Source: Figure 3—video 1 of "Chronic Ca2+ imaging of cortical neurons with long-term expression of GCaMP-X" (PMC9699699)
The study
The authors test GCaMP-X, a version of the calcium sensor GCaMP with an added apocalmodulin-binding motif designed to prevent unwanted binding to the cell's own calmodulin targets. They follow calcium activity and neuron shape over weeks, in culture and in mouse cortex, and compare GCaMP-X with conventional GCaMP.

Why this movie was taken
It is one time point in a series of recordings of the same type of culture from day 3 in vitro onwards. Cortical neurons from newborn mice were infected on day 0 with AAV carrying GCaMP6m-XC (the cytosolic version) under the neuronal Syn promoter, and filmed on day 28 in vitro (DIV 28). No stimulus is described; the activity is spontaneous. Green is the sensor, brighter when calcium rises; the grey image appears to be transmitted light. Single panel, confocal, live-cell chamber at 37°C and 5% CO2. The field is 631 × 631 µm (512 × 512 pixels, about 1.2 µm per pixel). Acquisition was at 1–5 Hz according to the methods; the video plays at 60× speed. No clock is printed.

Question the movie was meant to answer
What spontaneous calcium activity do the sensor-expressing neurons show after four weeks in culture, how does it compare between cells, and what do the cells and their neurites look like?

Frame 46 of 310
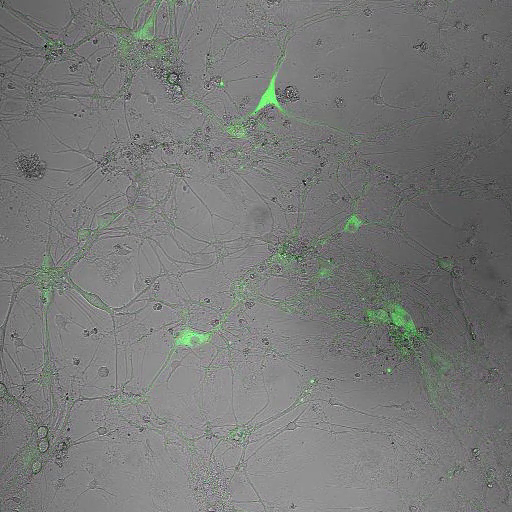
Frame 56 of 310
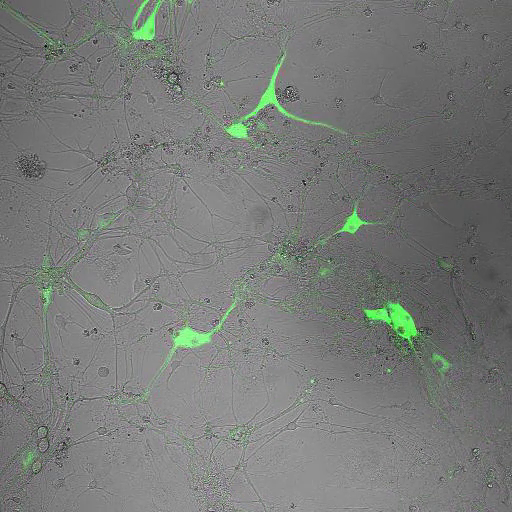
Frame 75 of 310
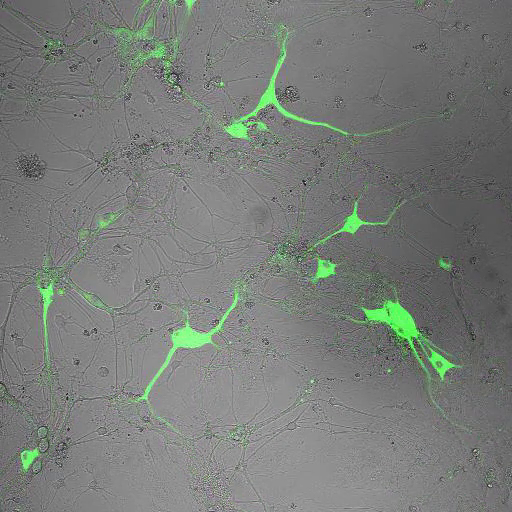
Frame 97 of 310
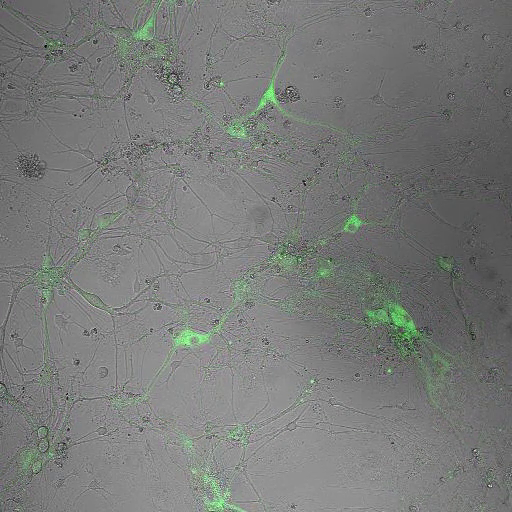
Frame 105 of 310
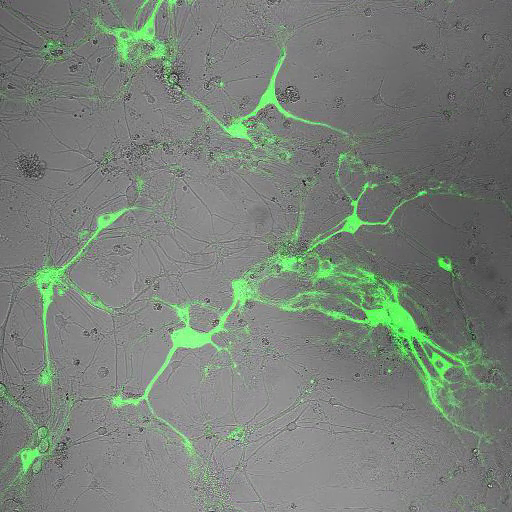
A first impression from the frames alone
One local group joins only about every third to fifth burst, at widely spaced times. Seen: this group and its beaded process light in bursts near frames 38-39, 98-100, 166-168 and 247-248. They stay near rest in other sampled bursts (9, 19, 53, 71, 105, 124, 133, 151, 180, 195, 212, 278, 301). The gaps between participations are roughly 60, 67 and 81 frames, much longer than the network's usual burst interval. Two of the four follow the two longest rests, but 38-39 and 166 do not, so the preceding rest alone does not explain them. Inference: the group may have its own slow recovery (vesicle depletion, slow potassium current, strong local inhibition) and act as a frequency divider of network bursts. Random recruitment remains possible with only four events.

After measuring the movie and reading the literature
One cell group skips half the bursts
One small group of neurons in a four-week-old culture flares fully in 6 of 18 network bursts, partly in 3 and barely in 9, but its timing shows no sign of a slow counter: it fired fully in one pair of back-to-back bursts.

Cortical neurons four weeks in culture fire in shared bursts. The first reader saw one group at the lower edge join only every third to fifth burst, at widely spaced times, and proposed slow recovery. Mechanism cannot be tested in this movie, and no other movie has enough bursts for a repeat. What can be tested is the timing, so I followed the group through all 310 frames.

The skipping is real. In 18 bursts the group responds fully in six (onsets 38, 98, 165, 246, 259, 278), partly in three (180, 212, 297) and weakly or not at all in nine. It falls below 30% of its maximum in 10 of 18 bursts; eight other regions do so in at most one. Focus and drift do not explain it.

The timing claim fails. Sparse frames hid full events at 259-261 and 279-280 and partial ones near 181 and 297. Intervals between full events are 60, 67, 81, 13 and 19 frames, including one back-to-back pair. They match random draws from the bursts (P=0.33-0.68). A simulated steep recovery tuned to a similar event count produces an interval that short in 2.3% of runs. Response is not significantly related to time since the group's last event (permutation P=0.13-0.18) or the preceding interval (p=0.16). Both correlations are positive, however, so a weak or fast recovery remains possible with only 18 bursts.

Nor is it plain independent chance. With the group and its surroundings masked out, the rest of the field still differs with its response (P=0.0046), although the largest pattern of variation does not track it (p=0.26). The best reading is that bursts differ in which subpopulations they engage, and this group is weakly coupled. The route is unresolved at this frame rate. A weaker right-hand bundle when the group is strong was post hoc and failed a region-wide test (P=0.12). A faint signal in eight of nine weak bursts may be passing axons.

The source paper calls this culture highly synchronized and plots mean correlation per view. None of Figure 3, its four supplements, Figure 4 or its first two supplements maps skipping. Partial bursts are known: calcium imaging of clustered cultures shows bursts that engage subsets of clusters (PMC4154651), and cortical cultures on electrode arrays show repeating burst patterns (PMC4815764). What remains is one more instance.

Seen: variable, graded participation by one group. Inferred: weak coupling and burst types. Untested: cause.

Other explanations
1. Slow recovery / frequency divider of 60-80 frames (about 4%). For: first four full events 60-81 frames apart; history correlations positive though not significant. Against: one pair of consecutive full events 13 frames apart (246, 259) and another full event 19 frames later (278). In a simulated steep-recovery model tuned to a similar count (tau 40, mean 7.2 full events) an interval of 13 or less appears in 2.3% of runs, at tau 80 in 0.1%. Not excluded: fast recovery (tau 20: 52%, but 11.4 full events) or shallow recovery, which was not simulated.
2. Distinct burst types or routes (about 45%, a sub-form of the best explanation). For: far-field covariation P=0.0046; patch brightness at onset predicts group (rho 0.76). Against: frame before onset does not (rho 0.28, p=0.26); lags are below about one frame, so route is unresolved; the patch overlaps the group's neurites.
3. Group inhibits the right bundle (about 4%). For: bundle peak lower when group is large (rho -0.50 to -0.64, p=0.03-0.004). Against: post hoc; whole-region test P=0.12; bundle duration rho 0.00; clipping. Right bundle is never below 60% of maximum.
4. Focus, drift or codec artefact (about 2%). Against: steady transmitted image, neighbours bright in the same frames.
5. Weak signal in skipped bursts is passing axons or neuropil (about 60%, for that component only); somatic subthreshold calcium is not shown.

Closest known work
Nearest: PMC4154651 (opened): calcium imaging of clustered cultures; each burst typically encompassed a subset of clusters. Same: local clusters join some bursts only. Differs: aggregates, faster imaging, long recordings, activation order mapped. Left as new: only this one instance in a GCaMP-X culture.
PMC4815764 (opened): MEA, rat cortical cultures about 3 weeks; bursts form a repertoire of patterns of subpopulations, similar ones successive and periodic. Same: burst types. Differs: spikes, many bursts, state dependence shown.
PMC6554329 (opened): alternating burst initiation zones with proposed transient local depression. Nearest to the recovery idea, but concerns initiators; bursts there typically recruit the whole network.
PMC9768383 (opened): calcium imaging on patterned substrates, bursts from small regions to the whole culture. Differs: substrate.

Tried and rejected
Slow recovery or divider. Preceding network rest (rho 0.36, p=0.16 with corrected amplitudes). Trend over the movie (rho 0.26, p=0.30). Pre-burst activity in the patch or bundle (frame before onset, not significant). Group-triggered shortening: bundle duration rho 0.00; top-middle duration reaches p=0.006 only after dropping burst 98, and is one of many tests. Reading the group as purely independent chance: disfavoured by far-field covariation. Drift or focus artefact. Repeat in other movies: no suitable bursts.

